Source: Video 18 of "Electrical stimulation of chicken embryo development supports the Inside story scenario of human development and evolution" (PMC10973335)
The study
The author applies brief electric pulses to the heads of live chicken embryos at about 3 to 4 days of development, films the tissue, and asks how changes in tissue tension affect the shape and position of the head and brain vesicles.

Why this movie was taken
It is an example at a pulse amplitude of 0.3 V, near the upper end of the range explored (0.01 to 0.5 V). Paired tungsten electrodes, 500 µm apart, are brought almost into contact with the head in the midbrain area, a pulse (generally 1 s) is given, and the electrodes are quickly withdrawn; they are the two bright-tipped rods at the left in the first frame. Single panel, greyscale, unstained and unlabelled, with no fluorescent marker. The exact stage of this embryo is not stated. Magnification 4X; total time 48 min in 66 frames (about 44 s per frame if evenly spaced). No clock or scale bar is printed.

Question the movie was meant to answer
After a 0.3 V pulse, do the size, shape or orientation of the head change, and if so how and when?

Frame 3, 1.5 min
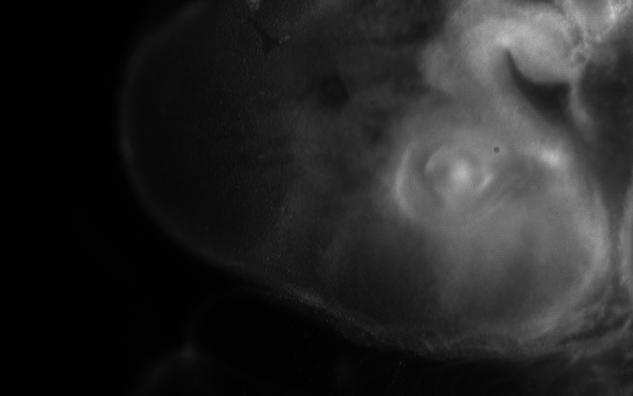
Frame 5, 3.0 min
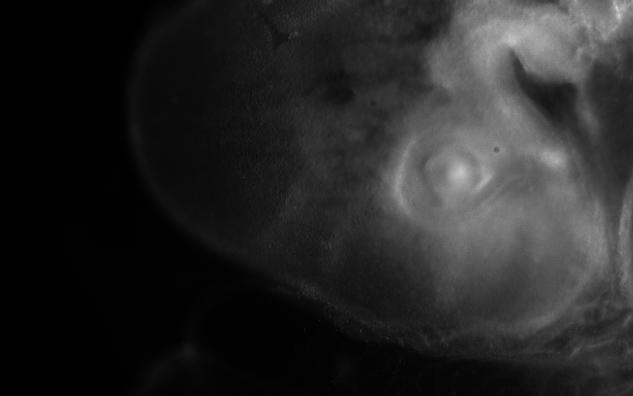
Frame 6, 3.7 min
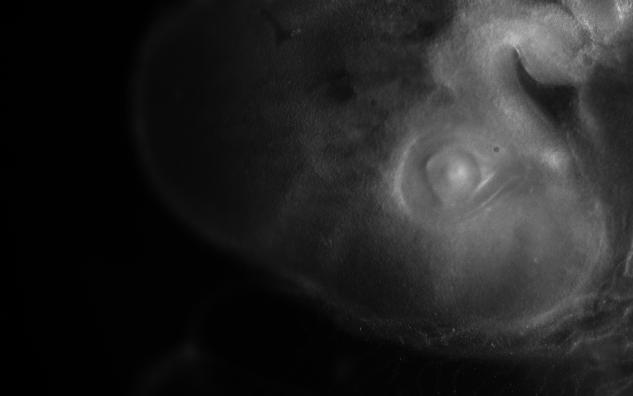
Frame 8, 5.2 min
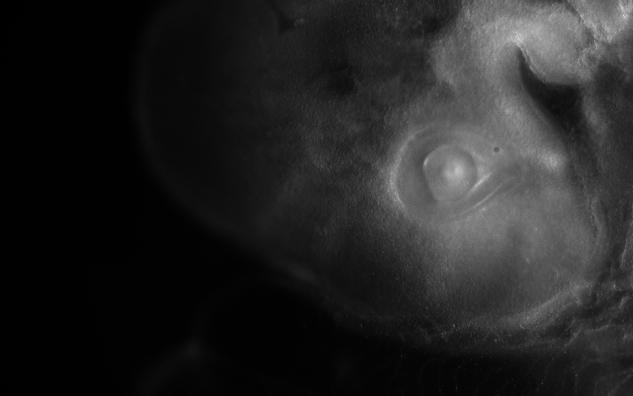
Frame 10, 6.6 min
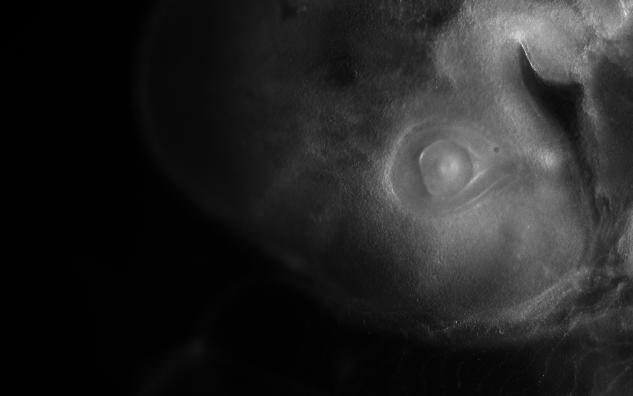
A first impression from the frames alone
Backward turn keeps its pace for minutes after electrode withdrawal, then fades quickly. Seen: with no electrodes in view, midbrain and face turn together against the direction of normal flexion. The turn keeps its pace until about 6.6 min and slows sharply by about 9 min. Established: simple elastic recoil is fastest at release and then decays. Inference: a driver builds or persists for several minutes. It could be slow actomyosin tension, falling fluid or blood pressure, or a posture change, and a sudden stop could mean the driver ended or the head met a mechanical limit. Without a pre-pulse baseline or sham, the current cannot be named as the cause.

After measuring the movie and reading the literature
Embryo head turns steadily, then nearly stops
In this one chick embryo the head keeps turning backward at roughly 1.5 degrees a minute until about seven minutes into the movie and then almost stops, but a bleeding embryo that got no electric pulse turned in a similarly sustained way, so the timing does not tell us the cause.

What cannot be settled comes first. This movie is one embryo with no sham, no baseline before the pulse and no heartbeat record, so neither the current nor tissue tension is tested as a cause.

What is seen is real. In 1 of 1 embryo the head turns backward after the electrodes leave. From frame 3 to frame 10 (6.6 min) the rate ranges from 0.85 to 1.97 and averages 1.56 degrees a minute; by frame 13 it is 0.43, and about 0.2 afterwards. Midbrain and face agree. A steady ramp followed by decay fits better than one or two decaying exponentials, also when fitting starts after the refocusing at frames 5-8, although two exponentials come close by then. The tracker recovers imposed rotations through blur.

Several results go against the first reader. Frames 1-3 show a head displacement, a focus change and about 2 degrees of turn per interval, which is as fast as the plateau or faster. A drive that builds up is therefore not shown. A background vessel moves during the turn as well, the pace is uneven, and frame timing is assumed.

Other movies weaken a link to the pulse. Backward turning for minutes occurs in 3 of 4 movies measured. The full pattern, held pace then quick end, is clear in only 1 of 4, the bleeding embryo of Video 12, which received no pulse. Of two pulsed movies measured, Video 9 fades gradually and Video 3 is ambiguous. Video 19, unstimulated, barely turns, though filming may have begun late.

I infer, at about 55%, a drive lasting several minutes: tension, falling pressure, or both. Multi-element passive recoil and a handling response each remain at about 20%. Whether the turn ends because the drive ends or because the head meets a limit is open. Apparent shrinkage slows earlier than the turn, but focus and tilt overlap those frames.

The author reports the movement, rates up to 1.5 degrees a minute, slowing and reversal, bleeding and handling as other triggers, and an offset between brain and belt contraction. Video 18 itself gets one sentence, 1 of 6 embryos above 0.3 V. Figures 4 and 6 show maps, four time points and heartbeats from other embryos, and no rate curve; the supplement legends add none. In frog epithelium an acute stimulus gives active contraction for about two minutes. What is left as new is one embryo's rate curve. Sham against pulse, with fixed focus, baseline and heartbeat, would decide.

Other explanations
1. Passive recoil or friction after electrode approach and withdrawal, with several relaxation times: about 20%. For: head jump relative to background in frames 1-3, fast first intervals. Against: held pace to frame 10; two-exponential fits worse.
2. Handling response or whole-embryo posture change: about 20%. For: author says handling alone causes this flexure (Video 19 legend); background vessel moves too. Against: Video 19 as filmed is about thirty times slower, though filming may have begun late.
3. Refocus, 3D tilt or uneven frame times: about 5%. For: focus steps, unknown sampling. Against: plateau-then-fade persists when fitting from frames 5-8; blur does not fake rotation. Tilt out of plane was not tested.
4. How it ends, mechanical limit or end of drive: undecided. The lower forebrain lies against a bright membrane fold throughout; no contact measurement was made.

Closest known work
Nearest: PMC10973335 (source, opened). Same movement, rate, multi-minute course, slowing, and alternative triggers. Left as new: only the frame-by-frame rate curve of Video 18, i.e. held pace to about 6.6 min then fast fading, in 1 embryo.
PMC12516192 (opened, passages): Xenopus epithelia contract 10-20 s after lysate, for 30-90 s, about 2 min in all; myosin inhibition weakens it; it cites Joshi 2010 for similar timing after electrical stimulation (that paper was searched for and not found). Same: brief stimulus, outlasting active contraction. Differs: species, tissue, shorter course.
Not opened, abstract openings only: PMC6560504 (calcium-mechanics model), PMC3011006 (linear viscoelasticity of Xenopus tissue), PMC9674774 (nose morphogenesis, physical face organization). Searches: checks.

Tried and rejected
Sequential tracking through frames 1-2 failed (scores 0.28-0.66 for most head landmarks); replaced by rotated-template search after a full-resolution version returned nothing. One-, two- and delayed-exponential fits did worse than the ramp for rotation; for shrinkage, two exponentials did well and a ramp did not. Blood pressure could not be read: dark midbrain patches change with focus, and 44 s sampling cannot show heartbeats. Video 12 frame 25 (11 deg/min) ignored as a poor match (residual 3.8 px); its frame 2 also gave -4.4 deg/min before the turn. My tracker gives 13-21° for Video 3, depending on the starting frame, against the author's 30°, so those magnitudes are rough; its first 15 frames are a frozen title image.

